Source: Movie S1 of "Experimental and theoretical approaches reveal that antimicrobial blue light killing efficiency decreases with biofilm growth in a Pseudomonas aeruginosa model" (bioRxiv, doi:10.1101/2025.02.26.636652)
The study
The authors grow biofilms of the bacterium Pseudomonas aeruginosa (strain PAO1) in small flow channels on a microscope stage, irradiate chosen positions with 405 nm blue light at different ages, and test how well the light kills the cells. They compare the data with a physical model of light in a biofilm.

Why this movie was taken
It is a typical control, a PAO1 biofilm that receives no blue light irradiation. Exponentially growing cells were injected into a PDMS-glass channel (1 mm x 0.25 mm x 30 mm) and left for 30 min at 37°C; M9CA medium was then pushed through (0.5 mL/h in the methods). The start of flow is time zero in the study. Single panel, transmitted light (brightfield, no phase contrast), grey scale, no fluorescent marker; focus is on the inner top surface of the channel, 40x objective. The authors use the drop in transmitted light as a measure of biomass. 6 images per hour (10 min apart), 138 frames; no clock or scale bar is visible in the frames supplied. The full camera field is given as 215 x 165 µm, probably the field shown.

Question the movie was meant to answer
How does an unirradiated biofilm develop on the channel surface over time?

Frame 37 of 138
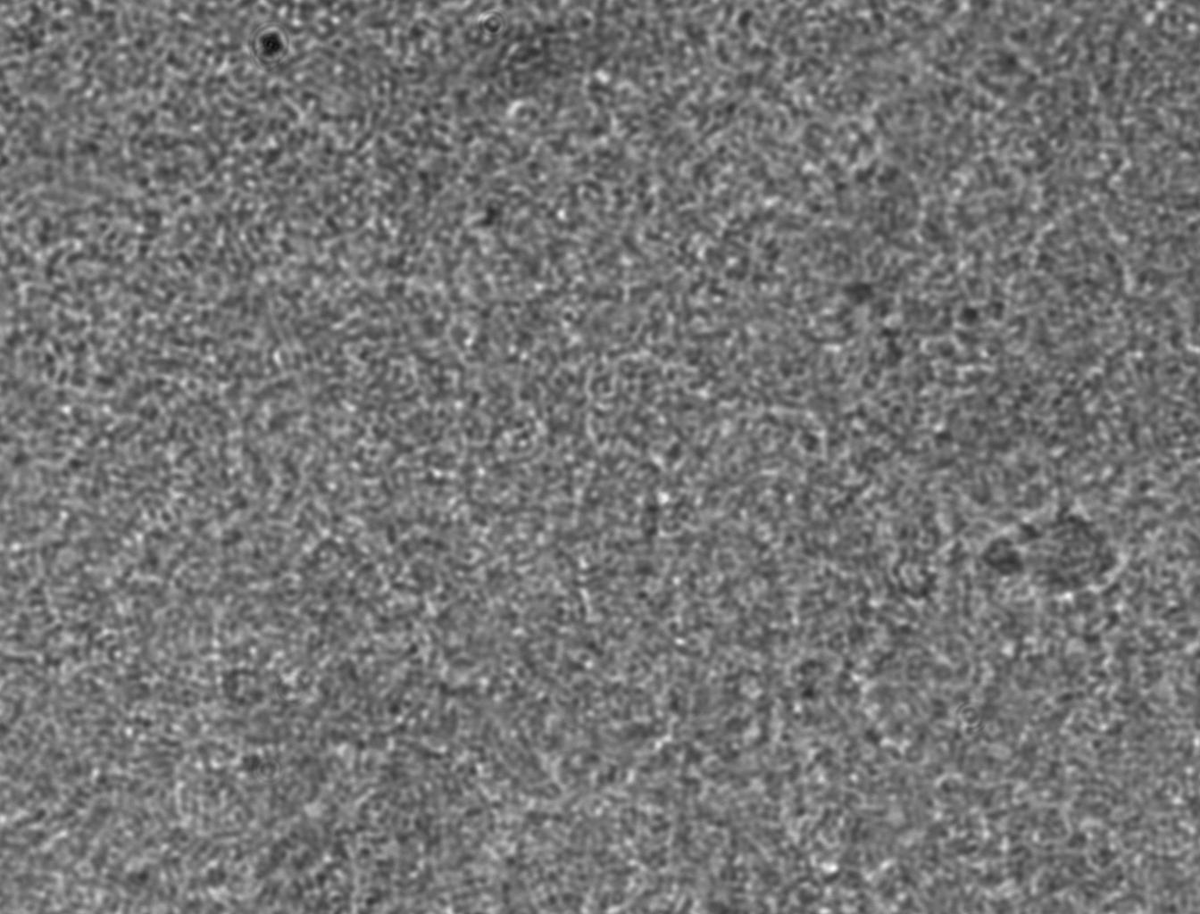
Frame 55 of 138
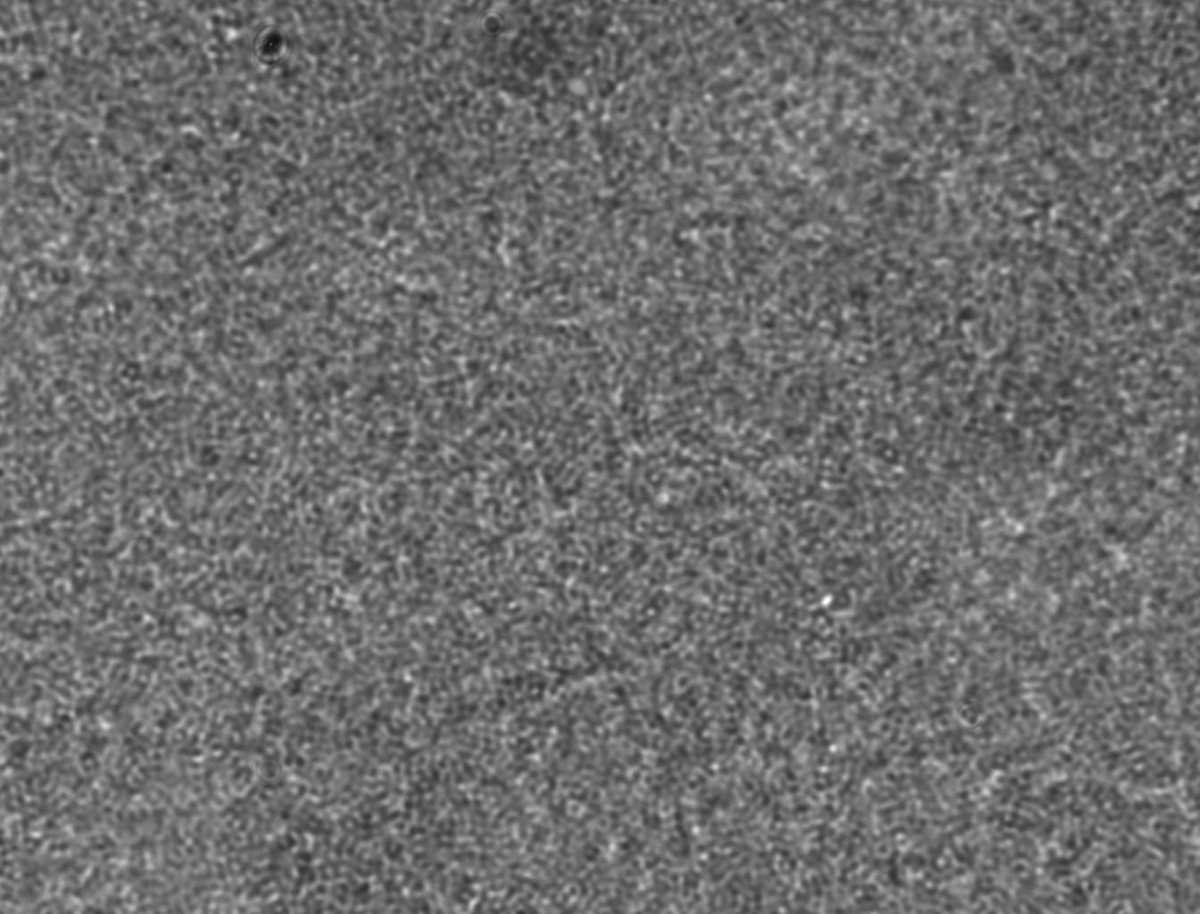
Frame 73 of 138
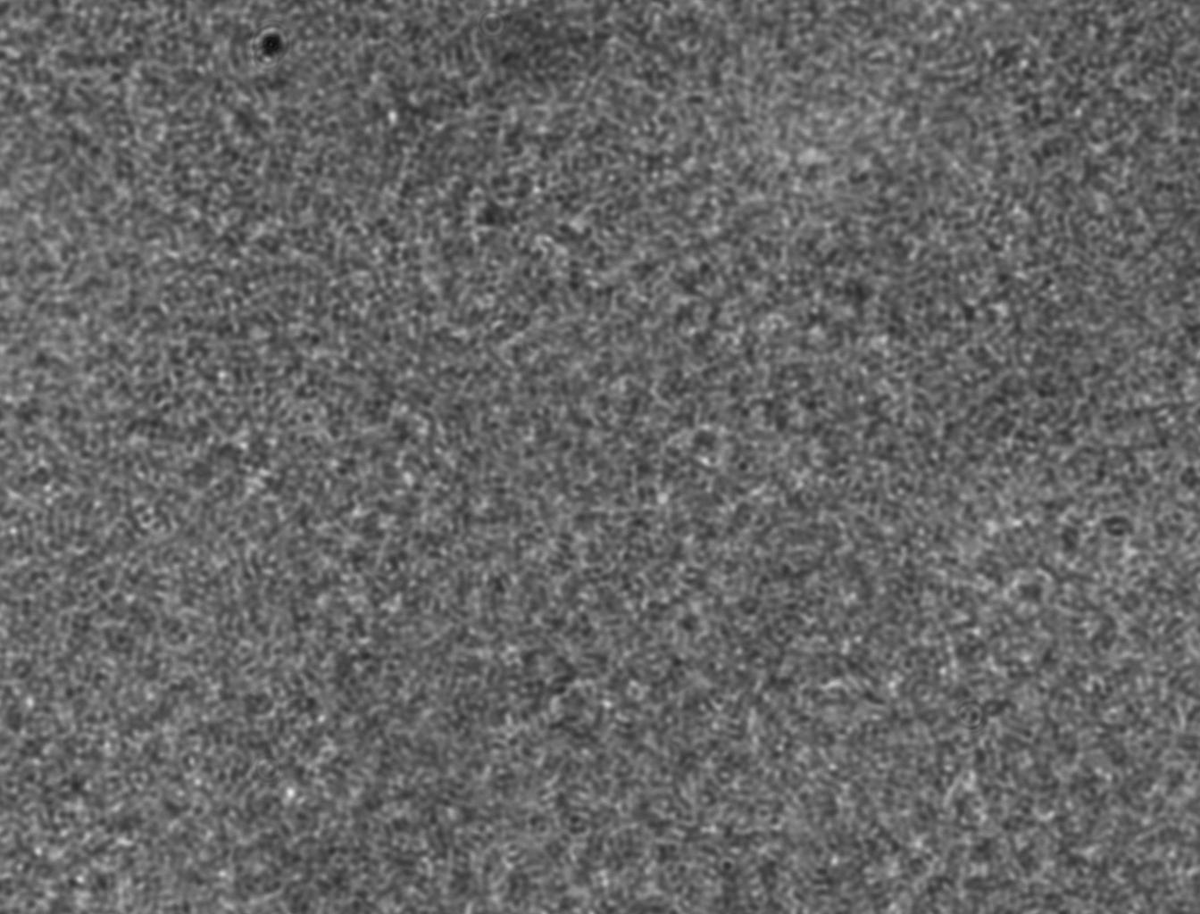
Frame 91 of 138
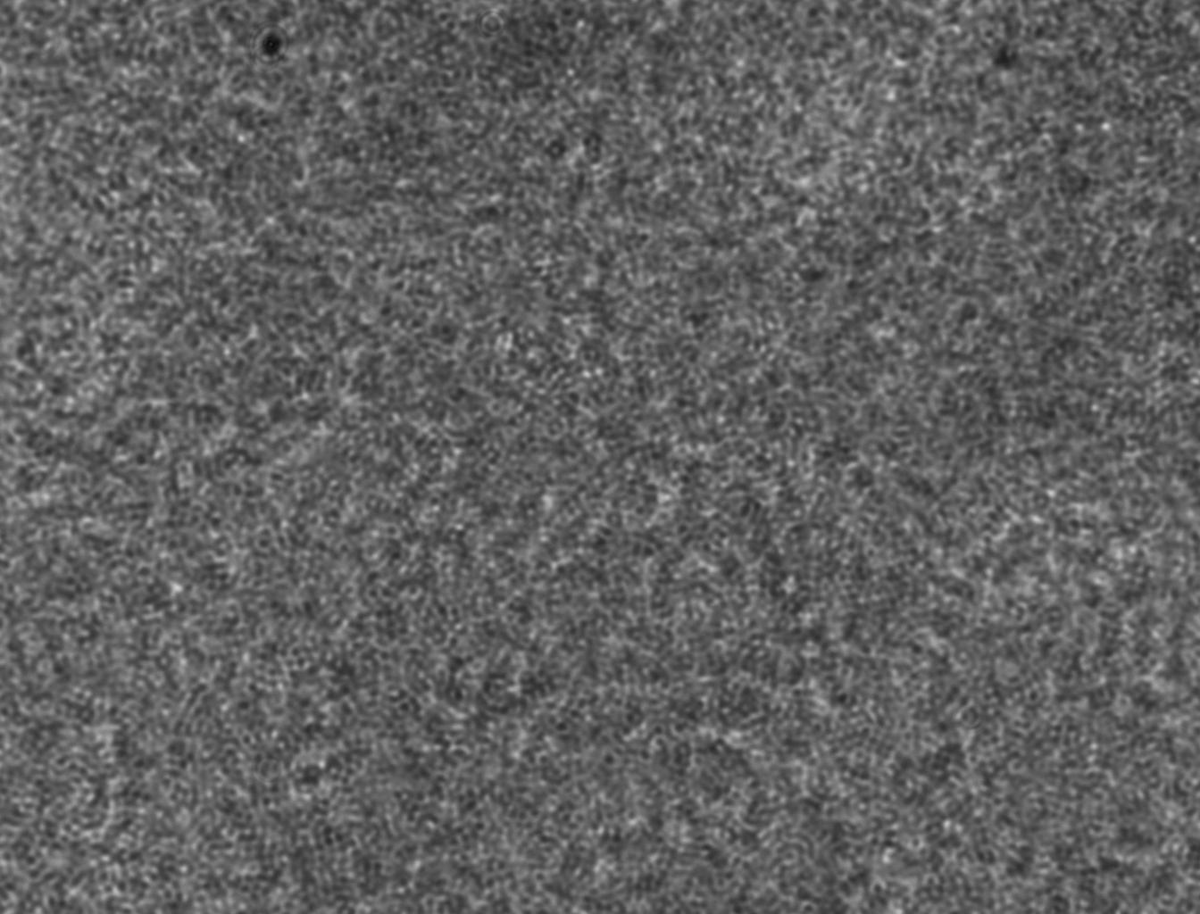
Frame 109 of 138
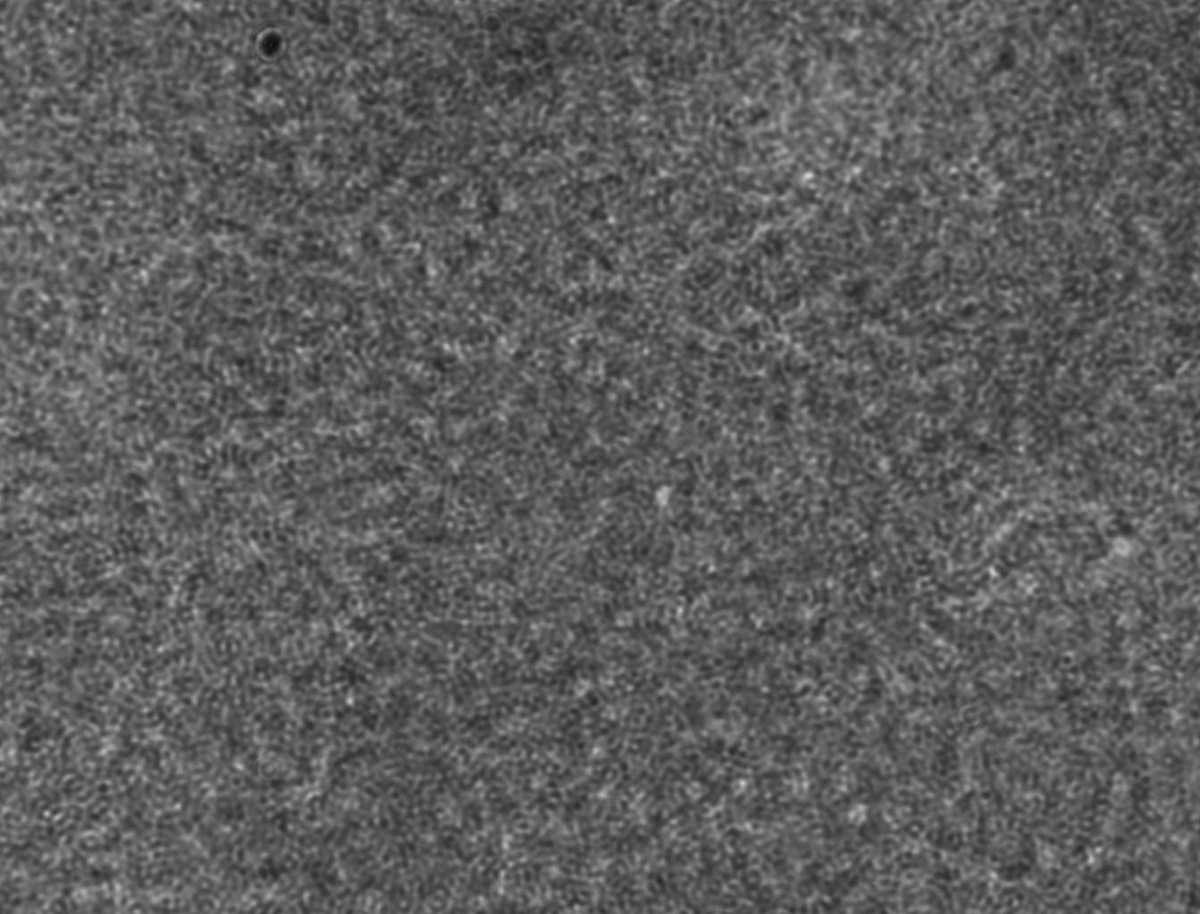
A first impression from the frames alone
A dark oval fades, but its upper rim and a point at its outer tip seem to mark the same spot for the rest of the movie, later with reversed contrast. Seen: small rounded dark patches (frame 32) become a bright-rimmed dark oval (frames 36-40), which breaks up by frame 44 and is lost by frame 47. A paler zone then occupies the site, and a bright-edged oval appears there around frames 106-110. New on rereading the close-ups: a bright point at the outer tip, sometimes with a dark spot beside it, is not only a late feature. It can be found at about the same place in frames 44, 55, 59, 73, 98, 106, 114 and 138. Bright points also recur along the upper rim in several frames (about 51, 75, 94, 102, 118). Inference: the spot may keep an anchored structure (matrix-rich remnant, cavity or wall flaw) for about 16 h while surrounding grain turns over, and the film over it stays thinner or looser. Early particles lie within roughly 10 µm, but none visibly coincides with the tip point. Hollowing of P. aeruginosa clusters by dispersal is known from other work; it is only one candidate here.

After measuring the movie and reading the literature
Dark oval leaves lasting outline in growing biofilm
In one place in one movie of an untreated bacterial film, a dark oval about 20 micrometres long appears within ten minutes, fades over roughly three hours, and leaves a faint pattern that can still be measured about 15 hours later, though its cause is untested and its brightest point is partly older than the oval.

What could not be tested comes first. There is one site in one movie, no depth or matrix information, and no image between the frame without the dark oval and the frame with it. The cause is therefore inferred. Movie S2, the only other movie, shows no full repeat; 0 of 6 abrupt local falls there became a clearly dark patch.

What is seen: in an unirradiated Pseudomonas aeruginosa film, a dark oval about 20 µm long appears at frame 31, five hours into the movie. Local transmission falls by 0.116 in one 10-minute interval, about eight field SDs and about twice the next listed fall in frames 29-60. It fades by frame 48, with absolute transmission rising as the rest of the film darkens.

The memory claim survives the test it most needed. The oval's pattern still matches the same place in 7 of 7 later windows, above every other position. After removing what was already on the wall and in the film before the oval, 0 of 400 random draws match it in any of the 7 windows, with or without the tip. The interior and upper rim carry this; the lower rim is lost after about frame 65. The same pixels in S2 show nothing.

Several results went against the first reading. Contrast does not reverse: 97 of 97 later frames correlate positively, and the rim stays brighter than the interior. The bright tip nearly vanishes in frames 67-73, and it is weakly present before the oval, including on the nearly bare wall. The whole pattern also has a weak early match, a wall particle lies under the rim, and the site was already pale. The stated refutation, a flaw in the bare wall, is thus partly met for the tip but not for the rest of the pattern.

I favour a sudden mechanical event, an aggregate landing or a raised patch collapsing or sloughing. Read as biomass, the step would be about one to 2.6 cell layers, depending on which logarithm the paper's conversion uses: too much for ten minutes of growth. Refraction could imitate it. Wall relief remains a serious rival. Dispersal hollowing is unlikely so early; known cavities are in mature microcolonies.

The text read and searched and Figs 1-3, S2, S6 and S7 do not report it. Nearest work concerns seeded aggregates that grow into protrusions. A z-stack with matrix stain and an image of the cleaned wall would decide.

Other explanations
1. Wall relief or debris shapes the film and the oval is a passing stage of filling (about 30%; as contributor to the tip, more likely than not). For: whole and tip templates match early frames above the field null; particle under the rim; site pale beforehand. Against: upper rim alone does not match the early wall (r 0.23, 86th percentile; -0.05 in frames 25-30), and the pattern outside the tip survives removal of the early pattern (0 of 400 in 7 of 7). A shallow wall feature invisible in focus but acting only on a thick film is not excluded.
2. Focus or refraction change, so no mass change at onset (about 10%). For: before frame 31 centre bright and edge dark (1.038/0.976), then the reverse; coarse mottle rises field-wide in frames 28-31. Against: wall particles show no clear jump (noisy measure), no other place has such a step.
3. Hollowing by dispersal (about 6%). For: bright rim, interior lightens. Against: no microcolony grows there first; onset about 5 h and 10 min; known cavities are in mature 2-day microcolonies.
4. Chance or general freezing of texture (under 4%). For: late texture persists everywhere (median local correlation 0.455). Against: checks. The site was chosen by eye, but the null spans the field.

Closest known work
Nearest opened: PMC4807362 (passages), aggregates in P. aeruginosa biofilm formation. Same: aggregates on a surface have a lasting local effect in flow cells. Differs: seeded at the start, and sites become tall protrusions; here the site ends paler than the field and no aggregate is identified.
PMC2654510 (passages), PAO1 matrix: Psl at the microcolony edge, matrix-free cavity after dispersal. Same: a rim around an emptied interior. Differs: stained, mature 2-day microcolonies.
PMC5389662 (passages), biofilm under flow in a millifluidic setup: no such event in the passages returned.
Not opened: PMC13669389 (model of erosion and sloughing), PMC10746223 (voids after dispersion).
Left as new: a pattern from one abrupt event in a flat film measurable at the same place about 15 h later. Only seven searches were made, so absence in print is not established.

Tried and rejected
- Registering on the black dot: same pixel in both movies, so optical; wall particles used instead.
- Shared optical pattern at the site: late S1-S2 correlation 0.04; template absent in S2.
- Local texture persistence alone: 77th-97th percentile, too weak.
- Tip-versus-wall jitter as proof of depth: uninformative, as an optical spot gave 0.53 in x.
- Scratch under the upper rim: a bright straight line runs along it in frames 31-32, but the early rim match is not significant. Not fully excluded.
- Early sparse coverage as cause of late paleness: rank correlation -0.08 in S1, 0.29 in S2.
- S2 frames 23, 29, 35 are dim (median 54-59 v about 120), so steps beside them were discarded.
- Layer estimate in my first draft used log10 only; Methods define µOD with ln, so both are now given.

